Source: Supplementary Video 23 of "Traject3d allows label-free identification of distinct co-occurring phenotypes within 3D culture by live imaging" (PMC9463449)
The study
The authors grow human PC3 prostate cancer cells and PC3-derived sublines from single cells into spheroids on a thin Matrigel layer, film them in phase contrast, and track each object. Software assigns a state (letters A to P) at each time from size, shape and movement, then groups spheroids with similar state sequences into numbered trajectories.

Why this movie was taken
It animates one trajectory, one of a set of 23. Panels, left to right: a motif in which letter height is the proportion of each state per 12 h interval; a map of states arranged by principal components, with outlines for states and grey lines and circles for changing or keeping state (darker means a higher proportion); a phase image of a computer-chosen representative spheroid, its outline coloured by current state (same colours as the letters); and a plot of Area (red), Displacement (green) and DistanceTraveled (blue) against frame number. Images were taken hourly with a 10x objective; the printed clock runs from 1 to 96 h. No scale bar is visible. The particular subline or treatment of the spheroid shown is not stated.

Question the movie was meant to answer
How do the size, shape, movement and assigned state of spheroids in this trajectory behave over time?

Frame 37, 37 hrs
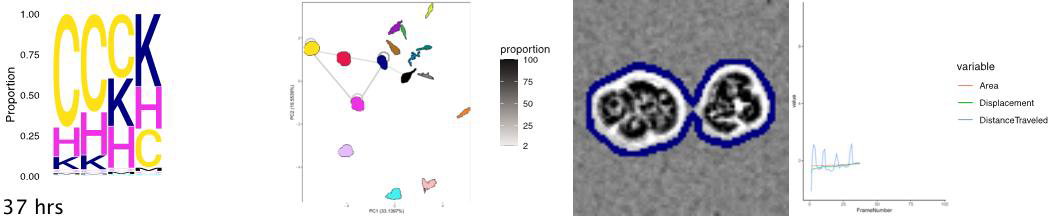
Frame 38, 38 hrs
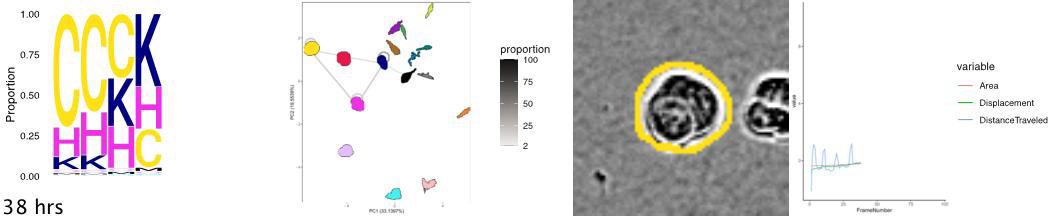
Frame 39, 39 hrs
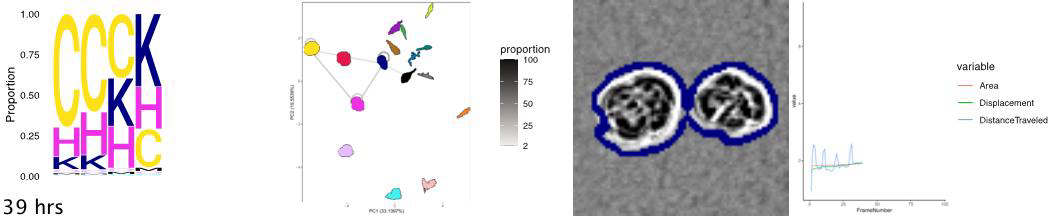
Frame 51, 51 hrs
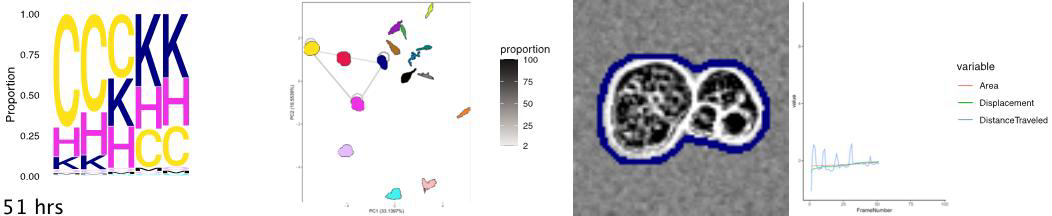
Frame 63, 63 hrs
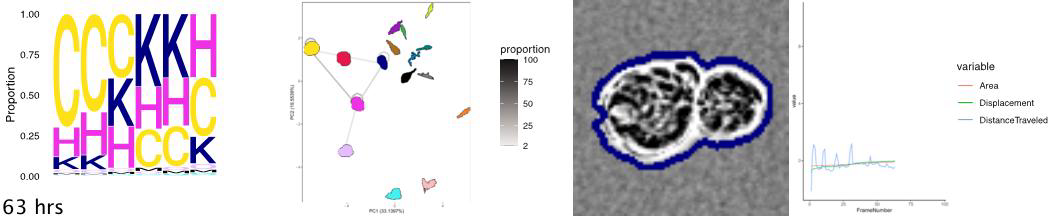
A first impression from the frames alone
The C-K-H-C sequence of this trajectory may be a signature of two spheroids meeting and fusing, not one spheroid changing phenotype. Seen: the object is C alone, K once outlined with its neighbour (39 to 64 h), mostly H as the pair shortens (65 to 73 h), and mostly C once merged. The leading state of the group follows a similar order: C to 36 h, K at 37 to 60 h, H at 61 to 72 h, C from 73 h. Inference: fusion may produce this order in many members, so a class based on shape and movement could partly encode local seeding density. Caution: the representative was chosen because its sequence is typical, so the match alone is partly circular.

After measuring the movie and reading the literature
Two merging cell balls read as one changing
In this movie the software's label change from "round" to "elongated" and back to "round" happens because two neighbouring tumour-cell balls touch, are outlined as one object and melt together, but only this one member of the class can be seen, so whether the class is defined by merging is untested.

Whether trajectory 23 as a class is a fusion signature could not be tested: that needs merge scores for its members and a density series, and neither was available. What follows concerns one object, plus one representative in each of five other movies.

The movie shows two small balls of PC3 cells side by side. Until 36 h the software outlines the left one and calls it C, a round, still state (34 of 36 frames). At 37 h the outline takes in both, area rises 1.86-fold and the label is K. At 38 h the neighbour is dropped and the label is C; at 39 h they are joined again and stay so. The pair then rounds up: eccentricity falls from 0.90 to 0.41-0.50 by 78-80 h without net loss of area, while labels move from K through a mixed, mostly H, block to C. In this object the sequence records contact and coalescence, not one spheroid changing shape.

All four other K-led movies opened (9, 10, 14, 19) also enter K by joining a neighbour; including this one, 10 of 10 reliable direct C-to-K entries show a 1.72- to 2.01-fold jump. Video 22, without K, shows neither. The return to C is weaker: 1 of 4 others rounds up, and that one is labelled C while two bodies are still visible. Four H-to-K switches had no jump, all in already joined objects.

Evidence on the class is mixed. Leading letters are pluralities. In its transition map the direct C-K link fades after about 66 h, as abrupt entry would predict, yet it is fainter than C-H or H-K at every time sampled. About 4 of 10 printed K examples look like single elongated bodies. The group Area curve shows no clear step but is mostly hidden. The representative was chosen to match the consensus, so its match says nothing about prevalence. I put fusion in most members at 0.3.

The idea is largely in print. The paper calls K enriched for touching and splitting, Supp. Fig. 11B shows this fusion, and a reviewer made the point for Movies 14 and 19; the authors replied that most K objects are not merging. New here is only the timing for one trajectory 23 object and the reading of its tail as rounding. The text says merged objects do not contribute to trajectories, yet 5 of 6 representatives opened pass through a merger. Trajectories 10, 19 and 23 rise on ZEB1 depletion; that merging contributes to this is a guess to be tested.

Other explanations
(1) Many class members are single spheroids that elongate and re-round, about 0.5 as the majority route. For: among 10 K examples in Supp. Fig. 6 about 4 look like single elongated bodies and about 5 like two or more (by eye); trajectory 16's representative is K as a lone object; C-H and H-K links are stronger than direct C-K; authors state most K objects are not merging. Against: 0 of 5 opened K-led representatives entered K alone. (2) Selection circularity: the representative is the member nearest the class consensus, so matching order is expected and gives no prevalence. Certain as a limitation. (3) One spheroid changing phenotype in this movie: excluded by two visible bodies and the area doubling, <0.03. (4) Stage-shift artefact: DistanceTraveled spikes recur at nearly the same frames in all 6 group plots, suggesting a shared shift, but this cannot create the visible contact, <0.03. (5) Division of one spheroid: excluded here, the neighbour is separate from frame 1.

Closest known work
Nearest: PMC9463449 (source, opened, with peer-review file): already states that K includes touching spheroids and, by a reviewer, that Movies 14 and 19 are aggregation; prints this fusion in Supp. Fig. 11B. Left as new: frame-by-frame timing of label and area in trajectory 23, and the reading of its K-H-C tail as rounding of a joined pair, for one object. PMC5338862 (opened at search terms): tumour-derived aggregates coalesce in Matrigel; same process, different cells, no state classes. PMC7387529 and PMC11820107 (search abstracts only): spheroid fusion dynamics and imaging; no class labels.

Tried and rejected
Group Area curve as a fusion test: the red line is mostly hidden (37 of 128 columns readable for trajectory 23). Values about -0.3 early, -0.11 at 50, 0.14 at 80, against -0.31, -0.18, 0.0 for trajectory 22: no clear step, so no support for class-wide fusion and no refutation. Transition-map line darkness was measured at JPEG-like resolution and lines have no direction, so it only ranks links. Late Video 10 frames and gaps in Video 19 are colour-detection failures and were not used. Supp. Fig. 10 cannot show neighbours. Scoring all members and a density comparison could not be run.

